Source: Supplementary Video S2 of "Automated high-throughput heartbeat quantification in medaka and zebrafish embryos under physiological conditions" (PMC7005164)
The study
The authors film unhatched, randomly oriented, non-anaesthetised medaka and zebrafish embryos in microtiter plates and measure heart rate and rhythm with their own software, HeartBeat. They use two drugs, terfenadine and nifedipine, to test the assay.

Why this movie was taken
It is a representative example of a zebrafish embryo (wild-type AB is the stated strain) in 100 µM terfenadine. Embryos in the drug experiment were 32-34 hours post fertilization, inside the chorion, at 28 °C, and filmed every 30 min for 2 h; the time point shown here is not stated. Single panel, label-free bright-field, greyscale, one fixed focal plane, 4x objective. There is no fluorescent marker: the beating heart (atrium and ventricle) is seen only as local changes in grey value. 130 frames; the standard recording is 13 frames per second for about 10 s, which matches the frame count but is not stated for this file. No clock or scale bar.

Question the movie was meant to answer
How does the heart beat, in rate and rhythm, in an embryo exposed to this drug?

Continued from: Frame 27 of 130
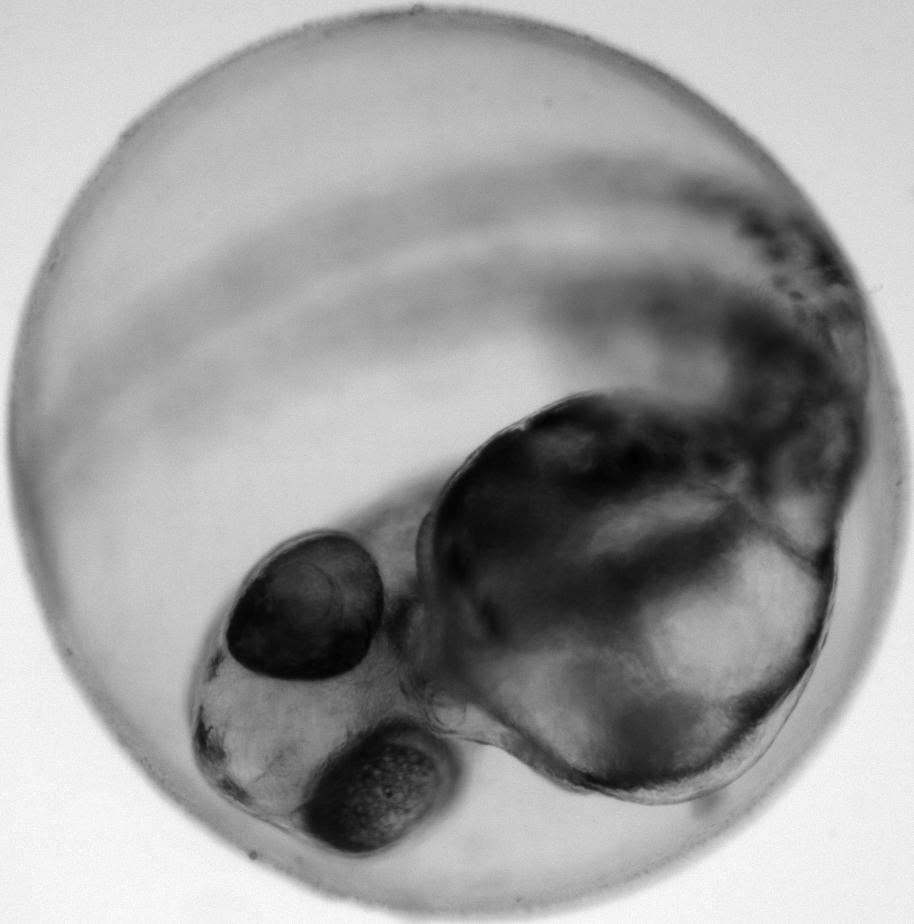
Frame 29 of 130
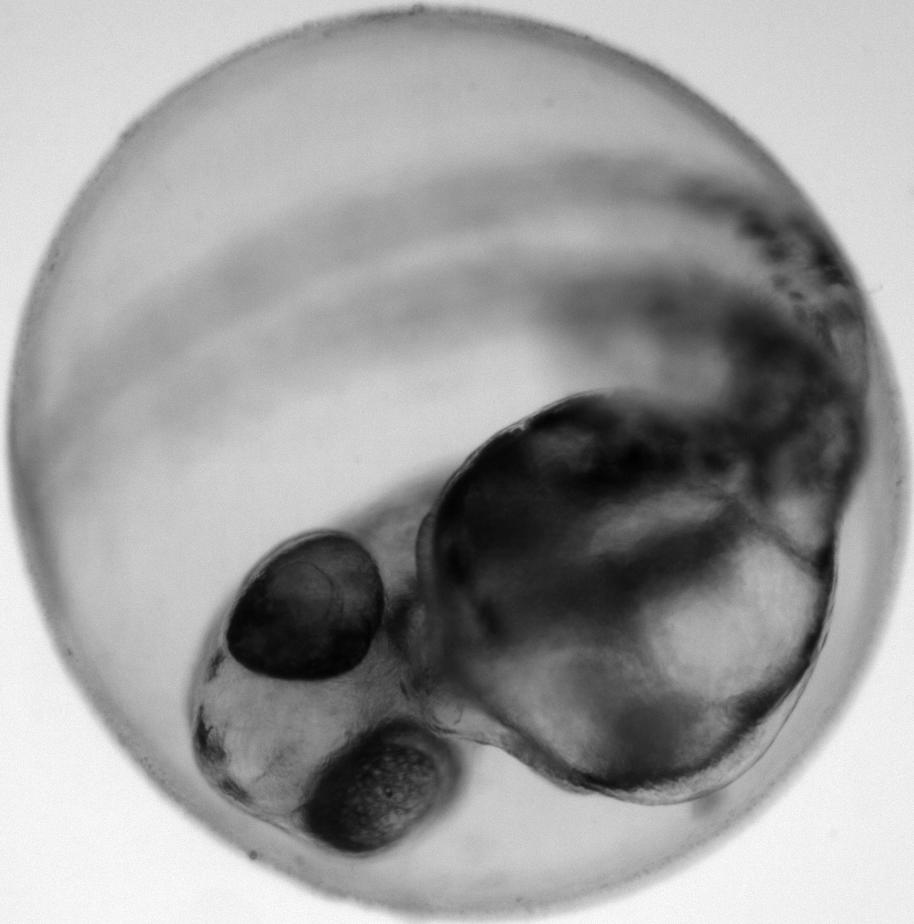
The chamber beside the nearer eye, probably the ventricle, passes from the end of contraction into the start of relaxation. Its outline steps inward to its smallest at frame 28, and at 29 a short curved rim remains with the wall only just turning outward. Its cardiomyocytes are probably at the end of their calcium transient.

The pale oval by the other eye shifts again at 28 and is settling at 29, after resting while the ventricle emptied. If the oval is atrial, this impulse reaches a ventricle that is still contracted and, with repolarisation slowed by terfenadine, probably still refractory. The ventricle would not be able to answer it, which is how 2:1 block arises. The wall here opens slightly after 28; no new contraction is seen.

The last small inward step at 28 coincides with the oval's movement, as it did at 10 and 19, so the oval site may tug on this wall. That would explain a two-stage contraction without a second ventricular beat.

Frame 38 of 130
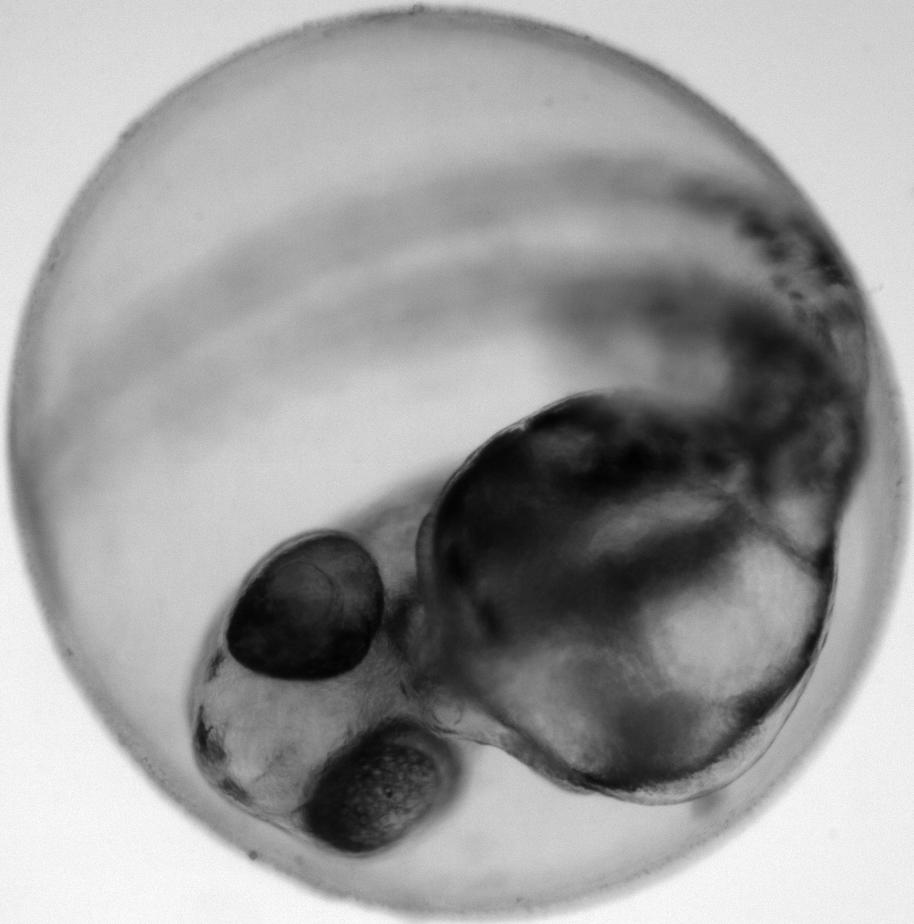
The heart keeps cycling under terfenadine, with no pause visible. The chamber beside the nearer eye, probably the ventricle, makes one complete beat: its wall moves outward at 30 and 31, the dome is widest at 32 and 33, narrows from 34, and is smallest at 37, with a small curved rim just starting to open at 38. Its cardiomyocytes go through one probable round of calcium entry and clearance, although movement through focus adds to the change.

The rim at 38 resembles the one at 29, nine frames or about 0.7 s earlier at the standard rate, because one beat separates them.

The pale oval by the other eye shifts twice in this time, at 32 and 33 with the ventricle widest, and at 37 with it smallest. The ratio of two oval movements to one ventricular beat has now held for every complete cycle seen. Stable 2:1 block explains this well if the oval is atrial; that identity rests on timing, since no chamber wall is sharply outlined there.

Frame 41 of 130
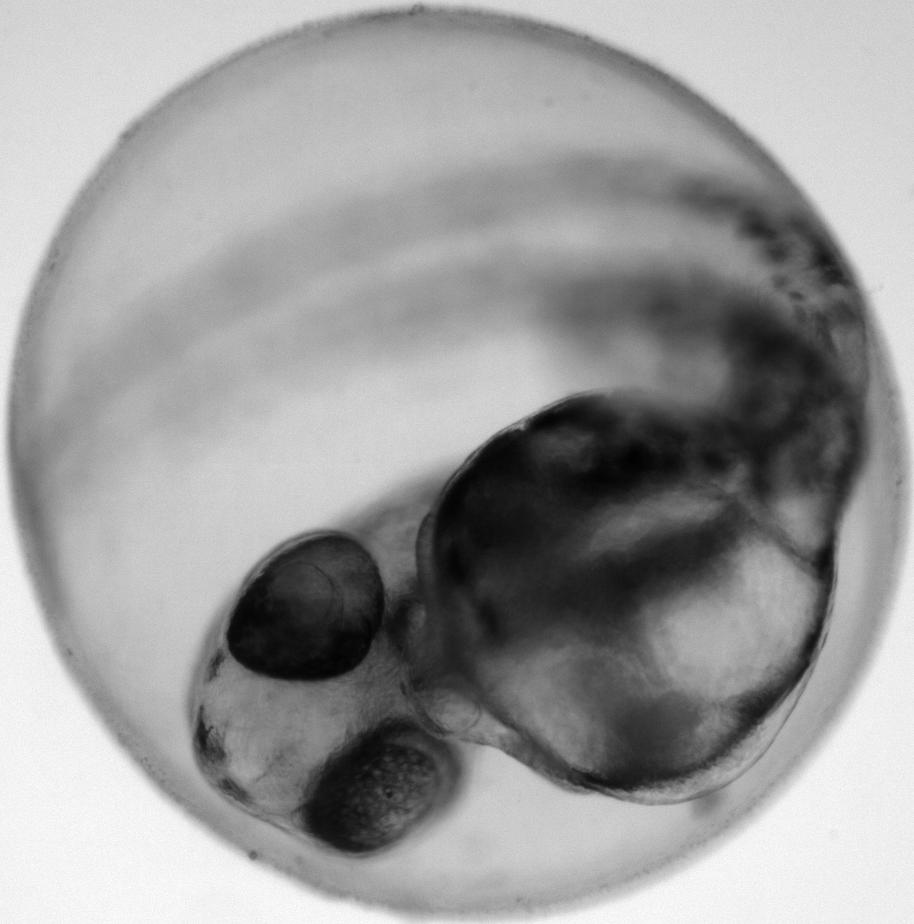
The chamber beside the nearer eye, probably the ventricle, is relaxing and refilling. Its small curved rim at frame 38 blurs and moves outward at 39; a rounded wall is wider at 40, then stands out as a wide, thin dome at 41. The cardiomyocytes are probably clearing calcium and yielding to incoming blood, so the rim at 38 was near the contracted end, although movement into focus may sharpen the last step.

Going from tight to wide takes about three frames, 0.2 s at the standard rate, much as in earlier fillings; small differences come from where the frames fall in a beat of just under nine frames. Relaxation shows no sign of becoming slower from beat to beat.

The pale oval near the other eye rests while the ventricle opens and shifts at 41, when the dome is wide. This repeats the pairing at 5, 14, 23 and 32, and fits an atrial stroke that completes ventricular filling and carries the impulse that will be answered.

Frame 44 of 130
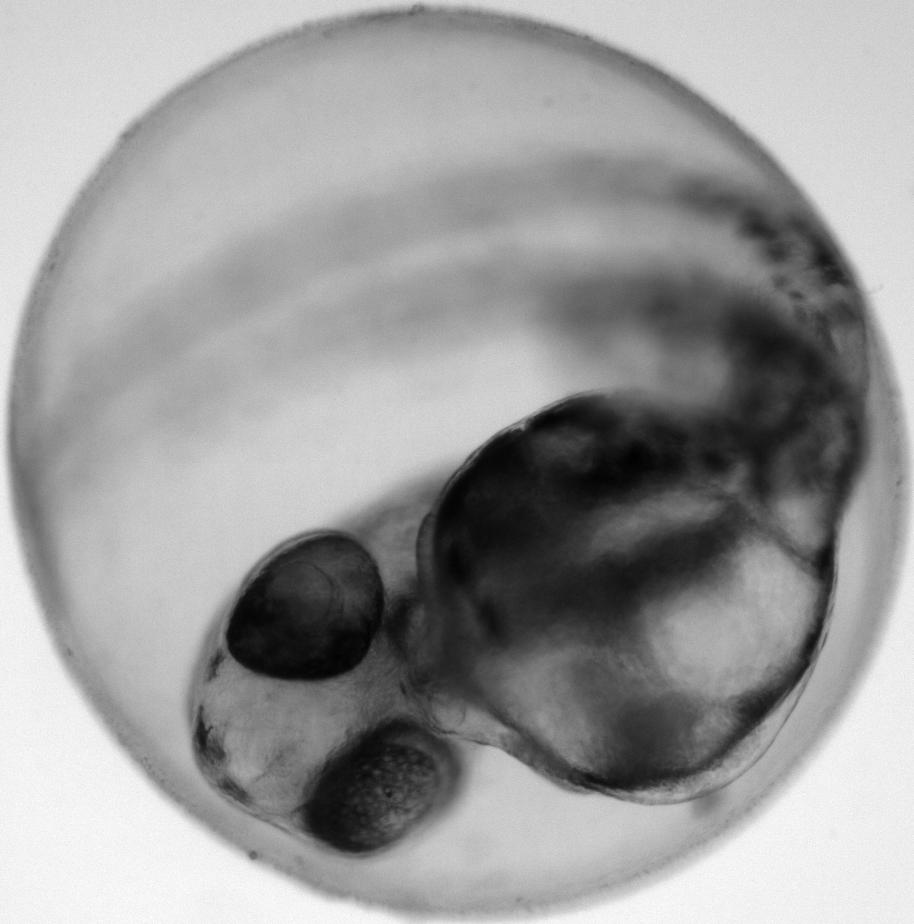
The chamber beside the nearer eye, probably the ventricle, is contracting once more, so its cardiomyocytes have recovered enough under terfenadine to fire again soon after filling. The thin-walled dome is still wide at 42, clearly narrower at 43 and small at 44, with the wall not yet at its innermost position. Calcium entry and myofibril shortening would produce this order, with some blurring as the wall moves through focus.

The sequence repeats frames 24 to 26, eighteen frames or two beats earlier, so the stroke looks reproducible and the interval of about nine frames holds.

The pale oval near the other eye is displaced at 41, settling at 42, and at rest by 43 and 44 while the ventricle empties. This is the oval movement the ventricle answers. As in earlier beats, the oval does not follow the large inward movement of the ventricular wall, which again argues against simple pulling.

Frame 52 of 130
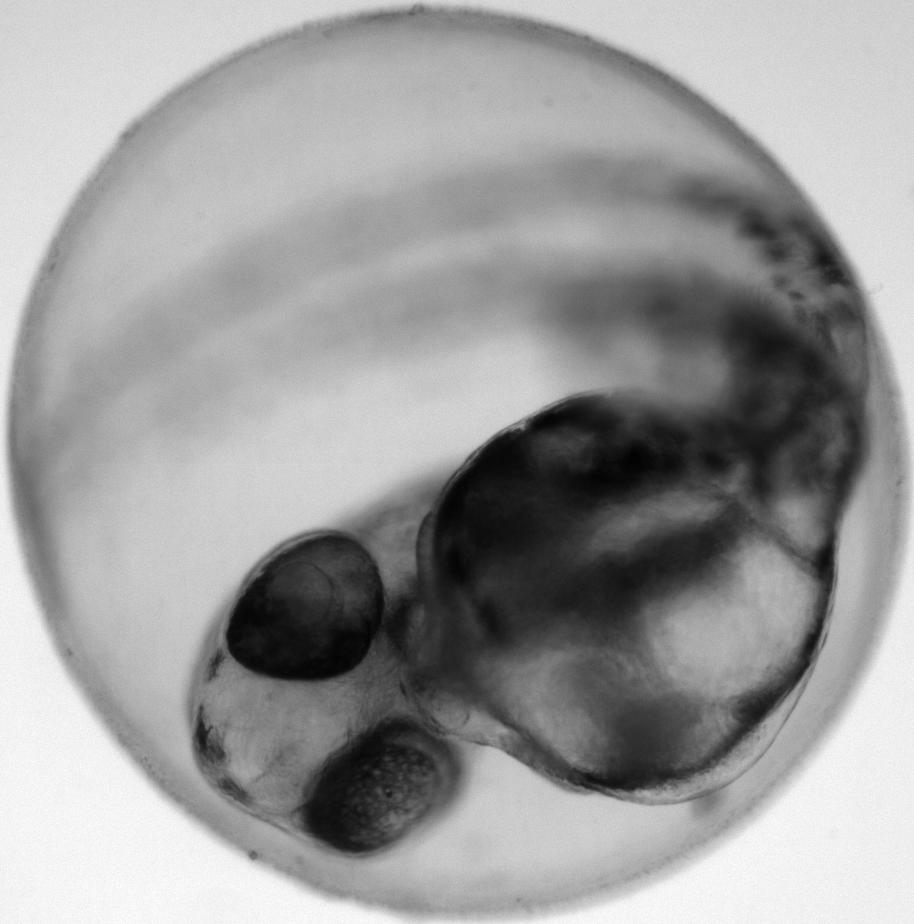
The heart keeps working under terfenadine with no sustained stop, and the tissue around it looks the same as eight frames earlier. The chamber beside the nearer eye, probably the ventricle, finishes its contraction at 46, opens through 47 and 48, is wide from 49 to 51, and is narrowing again at 52. Its cardiomyocytes have probably relaxed and been re-excited once, about nine frames after the previous stroke. The pale oval near the other eye shifts at 46, with the ventricle smallest, and at 50, with it wide, so the two-to-one relation continues: the first finds the ventricle contracted and is not followed by a stroke, the second is.

The pericardial space has not visibly widened and the yolk border is unchanged, so nothing here suggests acute fluid build-up. That is weak evidence about output, since oedema takes far longer than this to form. The exposure time is also unknown, so the drug may not yet have had its full effect.

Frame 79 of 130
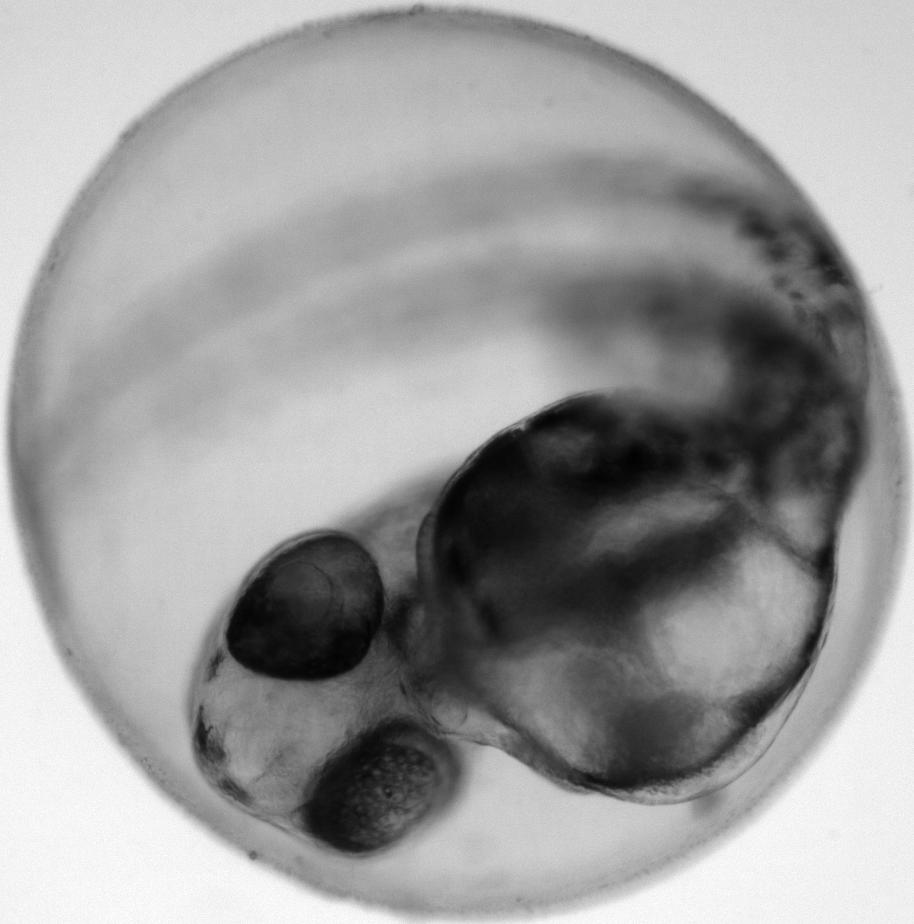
The heart is still cycling under terfenadine, about 2 s later at the standard rate. The yolk border and pericardial space look unchanged, so there is no visible sign of arrest, lasting chamber distension or fluid build-up.

The chamber beside the nearer eye, probably the ventricle, beats three times: it is smallest near 55, 64 and 73, widest near 58, 67 and 76, and contracting again at 79. Its cardiomyocytes are probably still clearing and reloading calcium on a steady schedule of nine frames, 0.7 s. The pale oval near the other eye shifts six times, near 55, 59, 64, 68, 72 and 77, twice per ventricular beat.

Blood is also moving: cells in the venous channel along the yolk edge drift toward the heart, in two surges per ventricular beat. That inflow follows the faster rhythm, as it should if the atrium beats twice as often, although venous return can also surge twice in a normal beat. Together these observations make 2:1 block likely here, with blood still circulating despite it.

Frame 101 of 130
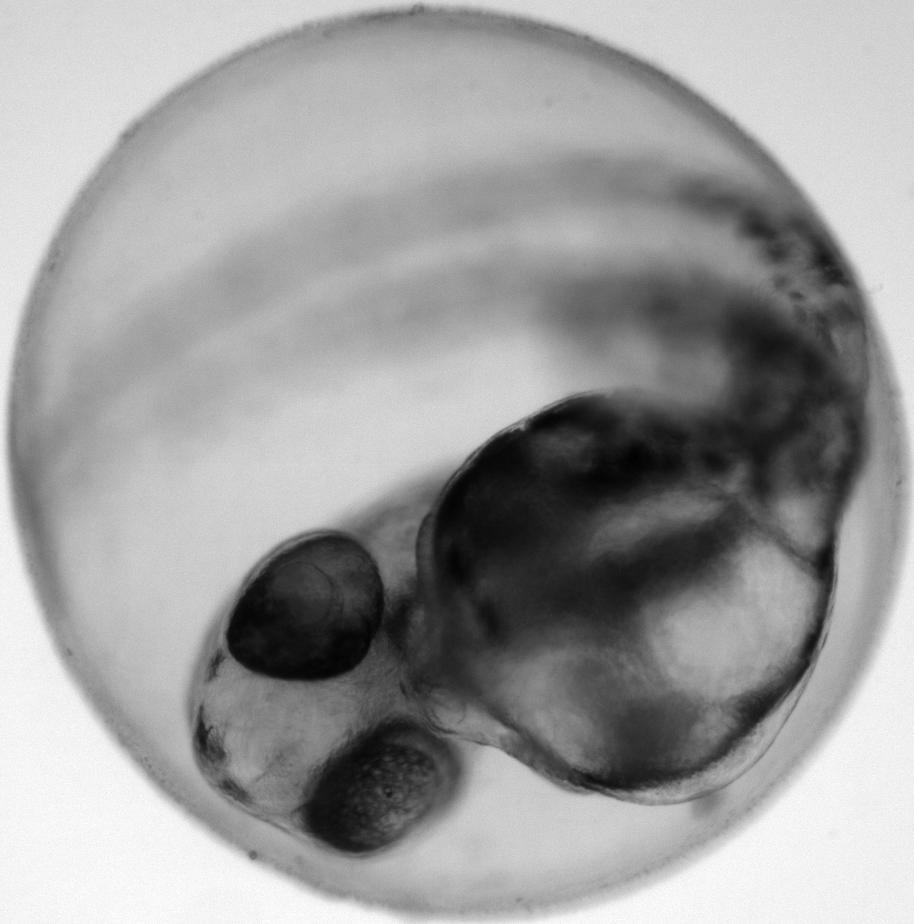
The heart is still being paced and is still contracting under terfenadine about 1.7 s later at the standard rate, with no sign of decline. The yolk border, pericardial space and head tissue match frame 79, so the chamber has not arrested or stayed distended, though this is far too short to watch a drug effect develop.

Beside the nearer eye, the chamber that is probably the ventricle is smallest near 81, 90 and 99, widest near 85 and 94, and starting to reopen at 101. At 97 it is still contracting, and the small loop at 99 is the contracted end. Its cardiomyocytes are shortening and refilling once every nine frames, the same 0.7 s as before, about 87 beats per minute.

The pale oval near the other eye shifts near 81, 86, 90, 95 and 99, about every four and a half frames. If it is atrial, its rate is near 175 per minute, faster than reported for untreated embryos of about this age, so the frame rate deserves caution; the two-to-one ratio does not depend on it.

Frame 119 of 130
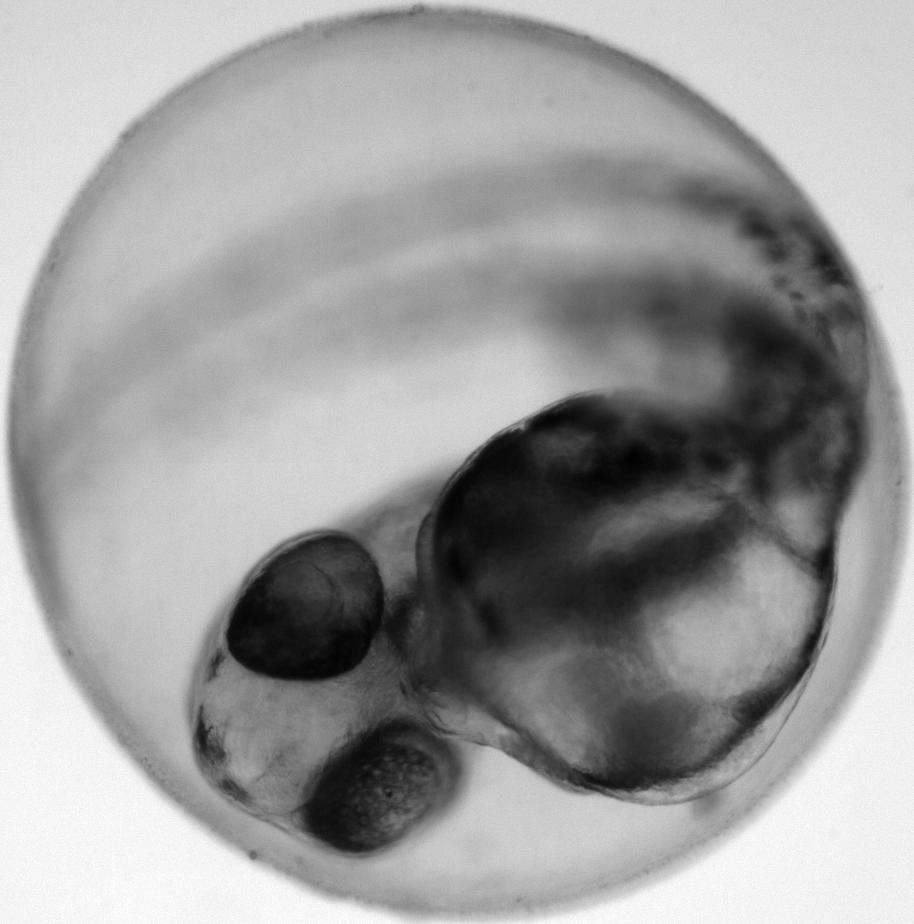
The heart keeps beating under terfenadine about 1.4 s later at the standard rate. The yolk border and pericardial space match frame 101, so the tissue has not visibly entered arrest or remained distended.

The chamber beside the nearer eye, probably the ventricle, makes two matching beats. It is widest at 103 and again at 112, smallest at 108 and 117, and reopening at 119. The second stroke takes the same course as the first, with no alternation between strong and weak beats. Its cardiomyocytes are probably alternating calcium-driven shortening with relaxation on a fixed schedule, so each answered impulse finds them equally recovered.

The pale oval near the other eye shifts four times, at 103, 108, 112 and 117, again once with the ventricle widest and once with it smallest. Under stable 2:1 block the unanswered impulse arrives when the ventricle is still contracted and probably refractory, and the next arrives after it has refilled. Passive pulling at both extremes remains a weaker alternative.

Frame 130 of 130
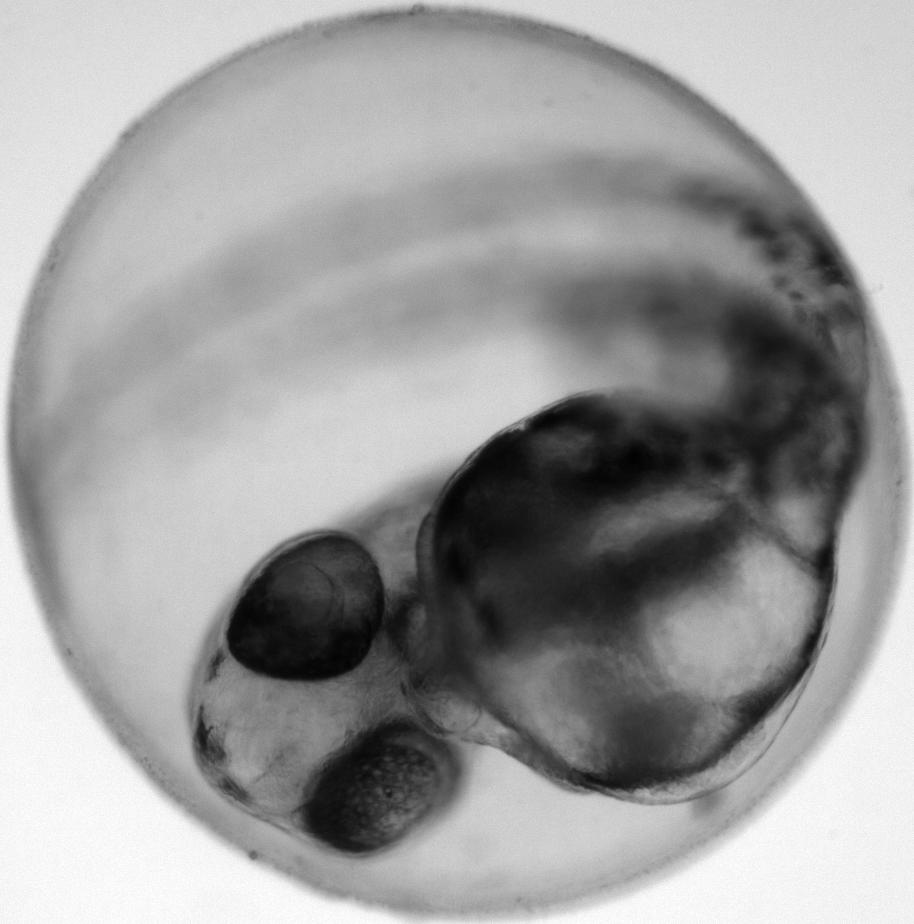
The heart is still beating under terfenadine as the recording ends, with the chamber beside the nearer eye, probably the ventricle, filled again. Its wall moves outward from 119 to a wide dome at 121 and 122, draws in from 123 to its smallest at 126, and returns to a wide, thin-walled dome at 130. The cardiomyocytes have probably shortened once and then cleared calcium, letting incoming blood stretch the wall. The pale oval near the other eye shifts at 121, 126 and 130, keeping its two movements per beat.

Across the whole movie the ventricle makes a beat every 8.9 frames, varying by only about 0.1 frame, or 88 per minute at 13 frames per second, while the oval shifts about every 4.45 frames, with nearly equal movements. Neither rhythm pauses or drifts, and the pericardial space does not visibly swell.

A regular ventricle at exactly half the rate of a second heart-linked site is most simply 2:1 block, as expected when terfenadine delays repolarisation. That the oval is atrial is inferred, and without an untreated recording the drug's part in it is not shown by this embryo alone.

